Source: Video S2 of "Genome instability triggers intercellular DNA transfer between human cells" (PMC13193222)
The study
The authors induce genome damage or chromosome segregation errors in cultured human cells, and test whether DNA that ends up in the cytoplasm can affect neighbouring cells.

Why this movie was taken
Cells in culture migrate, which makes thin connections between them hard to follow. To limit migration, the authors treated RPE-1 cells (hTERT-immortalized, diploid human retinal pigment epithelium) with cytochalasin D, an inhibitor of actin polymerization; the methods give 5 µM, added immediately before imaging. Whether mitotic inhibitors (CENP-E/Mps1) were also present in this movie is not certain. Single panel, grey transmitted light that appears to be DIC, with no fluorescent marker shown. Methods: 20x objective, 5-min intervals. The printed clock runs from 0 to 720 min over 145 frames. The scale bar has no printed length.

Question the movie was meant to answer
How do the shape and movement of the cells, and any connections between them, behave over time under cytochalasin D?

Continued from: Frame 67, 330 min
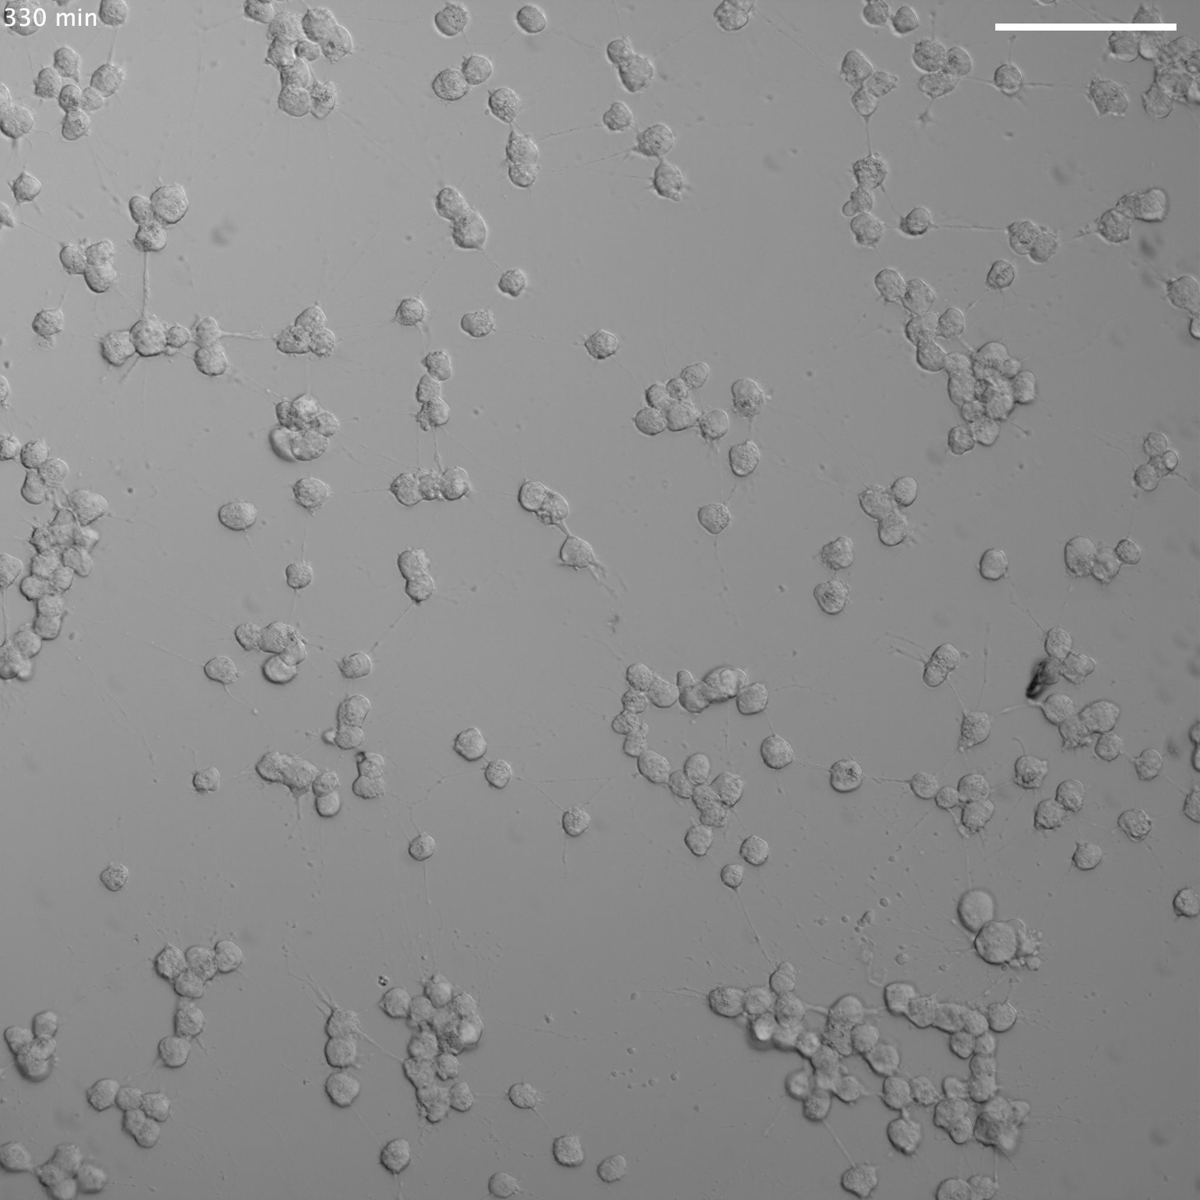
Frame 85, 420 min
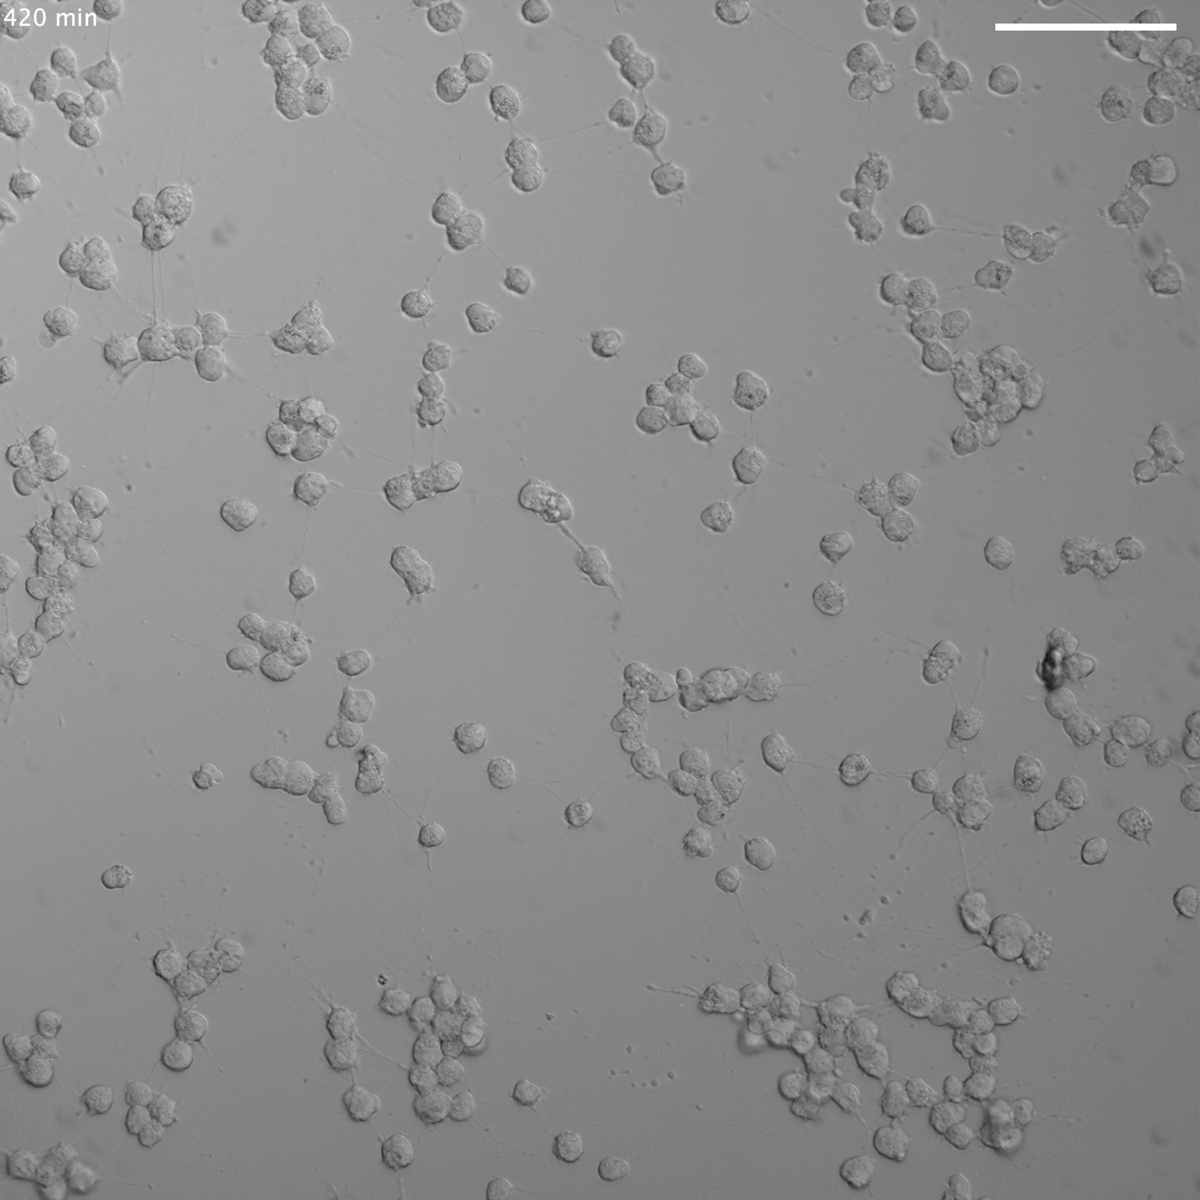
The RPE-1 cells are mostly rounded, but their remaining attachments are still in a tug-of-war. The largest islet, at lower right, parts into two clusters between about 370 and 390 min, with only fine strands left across the gap, so surviving cell-cell adhesions do not hold every group together. In the centre, the strand-linked cell no longer closes on its pair; it backs off along its own tail and lengthens the link, so its earlier approach was reversible. In the lower left, the bottom cell of a three-cell stack leaves toward an isolated sphere while a loose cell further left joins the adjacent cluster. Residual contractility probably pulls each body toward whichever anchor holds.

Above the lower-right cluster, the large smooth sphere persists until about 390 min, then shrinks by 420 min into a smaller oval aligned with a taut thread to the cells above. Roughly 70 minutes of rounding followed by shape loss, without visible division, could be mitosis ending without cytokinesis, since cytochalasin blocks the contractile ring; transient swelling fits too.

The straight thread left of centre fades but stays in place, and the upper-left strand now appears as two parallel threads, suggesting bundled fibres rather than one tube.

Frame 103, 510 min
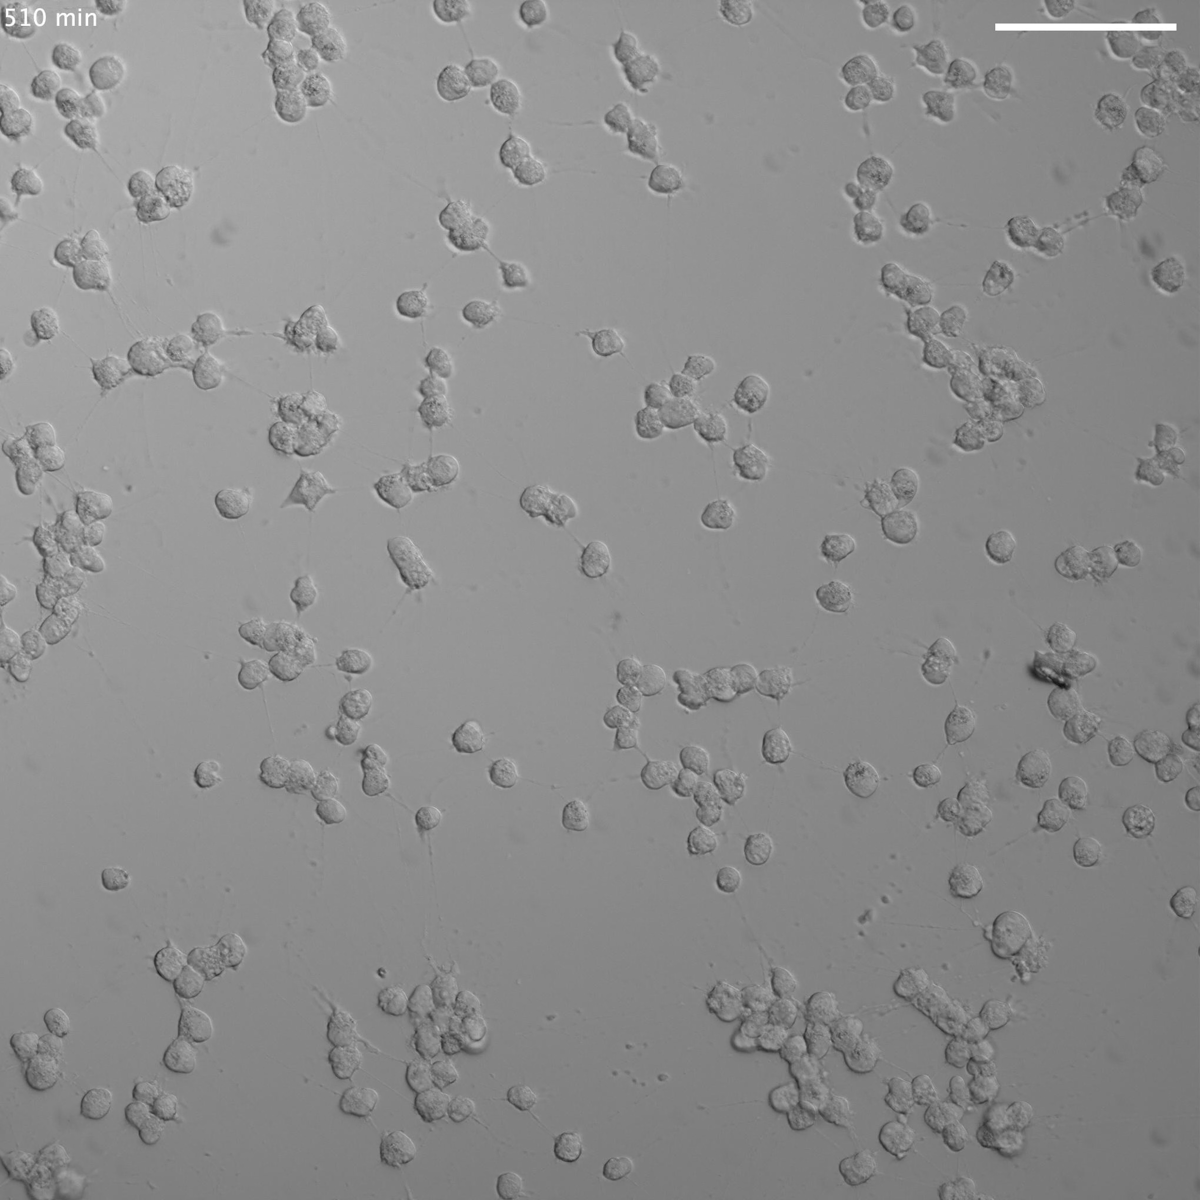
The rounded RPE-1 cells keep trading tension through their remaining attachments, and some change shape again. Left of centre, a single sphere becomes a diamond by about 495 min and a four-pointed star by 510 min, with little displacement. Opposing threads may be pulling it outward, or it may be partly respreading on microtubules; no lamellipodia are visible.

The paired upper-left threads fade between about 450 and 480 min as the trio above draws back, consistent with tethers giving way. In the centre, the strand-linked cell loses its tail and rounds, its link reduced to a thread. The curved chain breaks, its bottom cell going to the adjacent cluster. At upper right, a beaded strand now spans two groups; beading is common in thin processes lacking cortical support, so it need not mean transport.

The oval cell above the lower-right cluster moves up along its thread and rounds again, undivided, so its earlier shape loss is weak evidence for mitotic exit.

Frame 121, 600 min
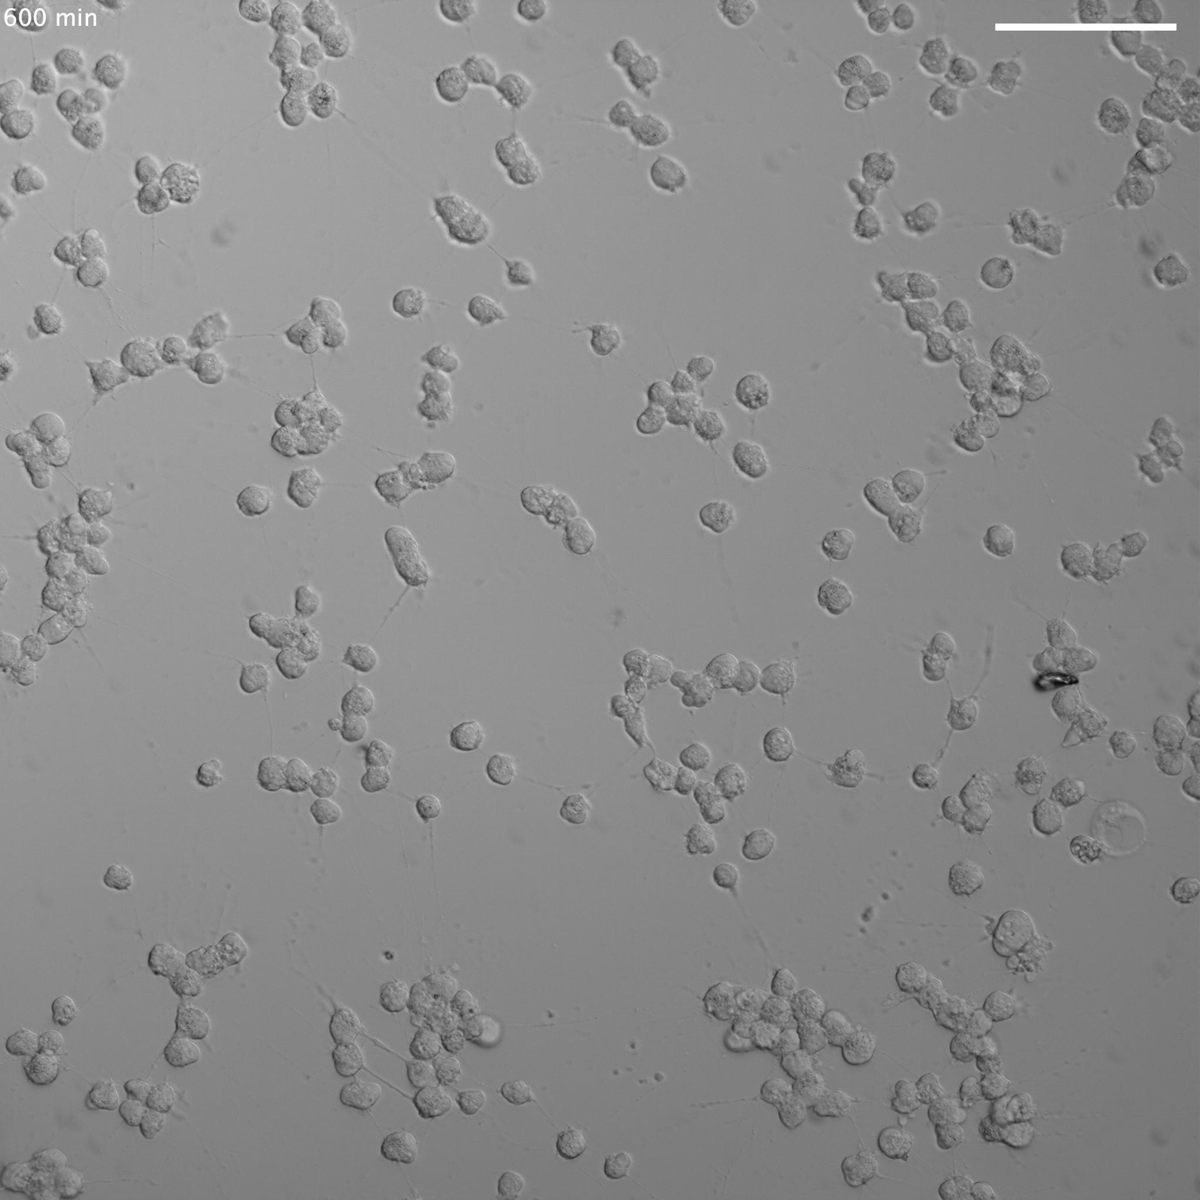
One RPE-1 cell on the right fills with vacuoles and balloons, while the others keep adjusting their tethers. At about 520 to 545 min its coarse granules are seen to be growing vacuoles; by 570 to 600 min they have merged into one or two large ones that leave only a pale rim, and the cell has grown to about one and a half times its earlier width. A smaller neighbour touching it also becomes vacuolated. In mammary and other secretory cells, actin loss after detachment makes vacuoles merge into one giant vacuole, and this favours survival; lines from non-secretory tissues did not do so there [PMC11542918]. A similar process is plausible here, but lysis is not excluded and no viability marker is shown.

Elsewhere, shape changes reverse: the four-pointed star left of centre rounds up, so it did not respread lastingly. The central strand-linked cell finally docks with its pair, and the upper-right strand loses its beads, leaving a thin thread.

Above the lower-right cluster, the roaming cell stays round between faint threads, the one to the sphere below growing fainter. Two straight strands between the lower-centre cluster and the column beside it thicken. Both follow threads already present at 510 min, so cytoplasm probably refills or bundles old links, and a new contact is unlikely.

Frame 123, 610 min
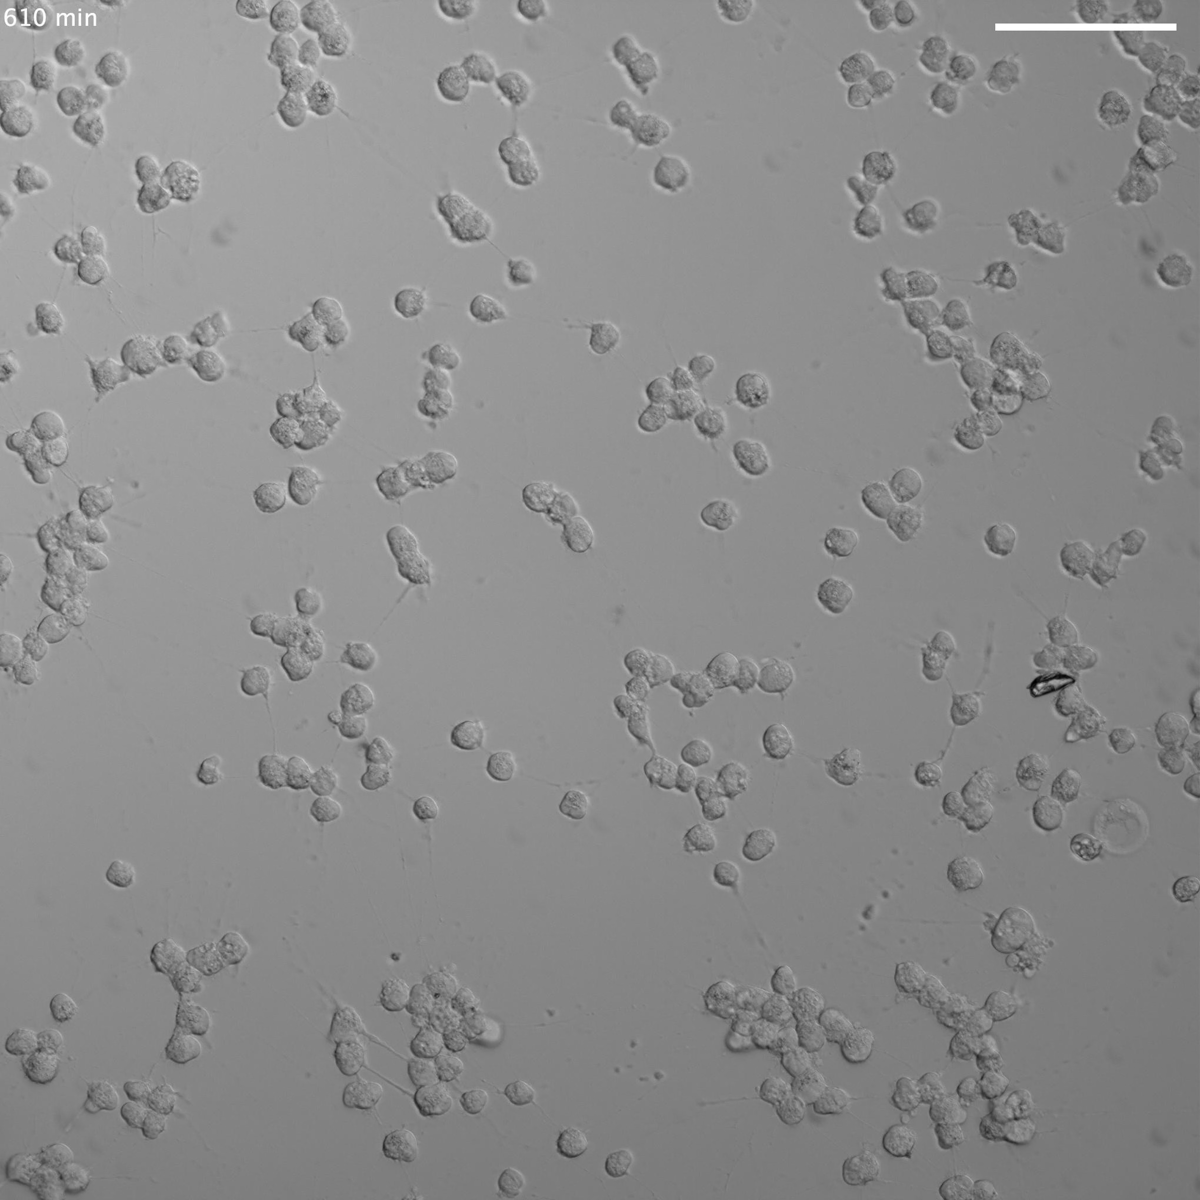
Most RPE-1 cells hold their rounded shapes and tethers over these ten minutes, consistent with attachments and residual tension being close to balance, but two local changes stand out. Left of centre, an isolated sphere moves stepwise up to its neighbour until the two almost touch. It shows no lamellipodium, so a fine tether shortening or letting go on the far side probably carried it.

At upper right, a smooth sphere above the large branched cluster becomes dented by 605 min and a smaller, crumpled body with short lateral projections by 610 min. Sudden cortical contraction or apoptotic shrinkage could do this, as could tethers pulling on the cell; it does not visibly divide, and no death marker is shown.

The pale balloon on the right keeps roughly its 600-min size, its large vacuole still enclosed by an intact outline, so it has not burst. The straight strands between the lower-centre cluster and its neighbouring column persist, although their cytoplasmic continuity remains unknown.

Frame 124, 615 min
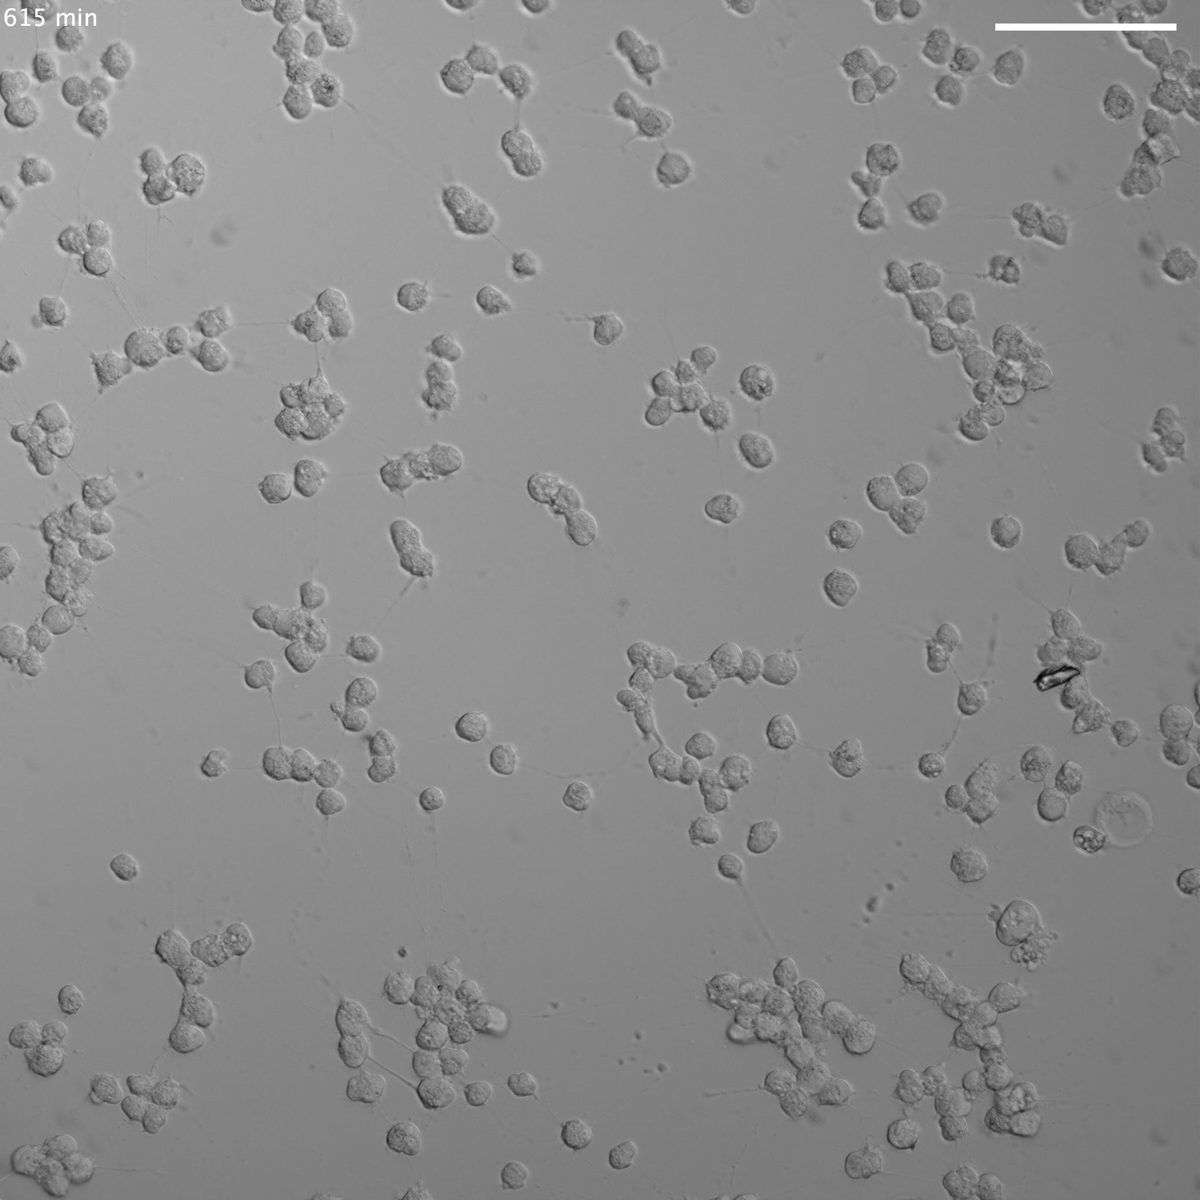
The RPE-1 cells keep their rounded shapes and tethers over these five minutes, so surviving attachments still roughly balance residual cortical tension. Nearly every body moves by the same small amount in the same direction, which is a shift of the field and not migration; relative to one another, the cells hardly move.

The crumpled cell above the large branched cluster at upper right stays shrunken and undivided, so its collapse was not a momentary contraction, though apoptosis remains unproven. The pale balloon persists without clear further swelling, and the paired strands in the lower-centre cluster still hold.

Several fine threads, including those running from the upper-left trio to the chain below, look sharper without their end cells moving. A slight focus change could explain this, so earlier threads that "became distinct" or faded are weaker evidence for new contact, tightening or loss unless the attached cells also moved.

